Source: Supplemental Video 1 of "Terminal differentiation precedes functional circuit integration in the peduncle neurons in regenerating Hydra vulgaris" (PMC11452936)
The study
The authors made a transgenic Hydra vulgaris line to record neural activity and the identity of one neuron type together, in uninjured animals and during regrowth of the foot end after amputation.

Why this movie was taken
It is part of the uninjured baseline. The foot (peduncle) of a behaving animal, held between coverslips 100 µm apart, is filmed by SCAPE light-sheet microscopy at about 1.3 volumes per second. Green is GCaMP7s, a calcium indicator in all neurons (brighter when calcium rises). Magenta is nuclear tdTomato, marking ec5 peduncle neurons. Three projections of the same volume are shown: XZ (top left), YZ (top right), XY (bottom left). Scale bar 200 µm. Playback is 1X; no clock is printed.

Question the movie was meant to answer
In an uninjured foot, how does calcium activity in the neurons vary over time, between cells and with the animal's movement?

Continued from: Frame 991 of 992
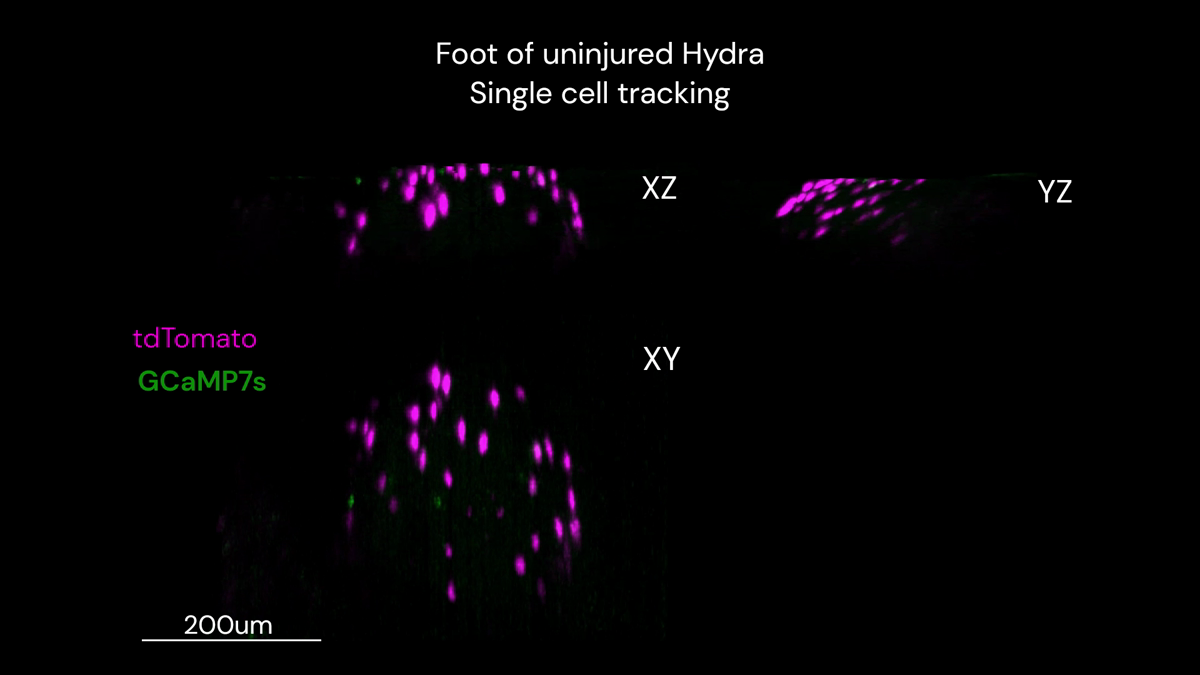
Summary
The Hydra foot is a muscular tube with ec5 neurons in its ectodermal net. No clock is printed, so times are frame numbers; each volume fills about three frames, roughly 0.8 s. Frame 1 shows GCaMP7s over most ec5 cells, near the level of the later bursts, so the movie probably opens as one wanes. Calcium fades by frame 19, then rises in part of the net as the foot draws in around frame 41. It falls before the foot re-extends (by frame 113), and elongation continues to about frame 311. The net is mostly quiet then, but weak shared ec5 rises (205, 271) coincide with a stall and a slight reversal.

Around frame 337, shortly after another weak rise (325), calcium jumps almost at once across the net and the foot shortens. A train of weaker shared pulses follows (349, then at least five from 371 to 433), with one partial re-extension between. Calcium then falls and the foot re-extends through about 653. A slow retraction with weak ec5 rises (about 667 and 749) precedes a second synchronized jump at 763, apparently a single strong pulse. The foot lengthens again by 823 and stretches slowly to 991. Synchronized neural drive followed by longitudinal muscle force is the simplest reading and fits other work on ec5 (PMC8144215), but the movie does not prove that ec5 causes it.

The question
The movie answers this partly. Calcium alternates between long quiet periods and abrupt shared rises that accompany contraction (337 and 763), and one burst is a train of pulses about 3-5 s apart. Shortening continues after calcium stops rising (341, 767), and sustained elongation proceeds with the ec5 net near rest (653, 991). Cells differ: most ec5 cells join the bursts, a few flank cells show little signal, calcium decays unevenly (479, 823), and scattered tdTomato-negative cells fire separately. The coupling is graded rather than all-or-none: small stalls and retractions go with weak rises in part of the ec5 group (205, 271, 325, 749). At about 1.3 volumes per second, the order of calcium and movement at burst onset is unresolved, but calcium comes first at one later pulse (383) and before one small reversal (325). Overlapping projections, tissue movement and approximate nucleus tracking limit cell-by-cell conclusions.

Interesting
A weak shared ec5 rise and small retraction come 3-4 s before both abrupt burst onsets (325 before 337, 749 before 763), yet similar weak rises (205, 271) lead to no burst. The circuit may be recruited in part before crossing a threshold, or weak contraction may feed back through stretch. Confidence is moderate that the weak rises are real, low that they trigger bursts. Faster imaging of many bursts, and imposed stretch or muscle immobilization, would test it.

Relaxation lags calcium decline after the repeated pulses (479) but starts earlier in the decline after the apparent single pulse (823). Sustained force may accumulate with pulse number, perhaps through slow peptide signalling such as Hym-176. Confidence is low to moderate. Faster imaging with muscle calcium indicators, optogenetic pulse trains and Hym-176 knockdown would test it.

Isolated tdTomato-negative cells flash while ec5 is quiet, and two also light up within the first burst (365-383), one staying lit between pulses. Two others brighten together near the surface (between 527 and 653). They may belong to another circuit, such as ectodermal RP1, which is active during elongation (PMC7452734). Confidence is moderate that separate activity exists, low on identity. An RP1 nuclear marker with GCaMP7s, then ablation, would test this.

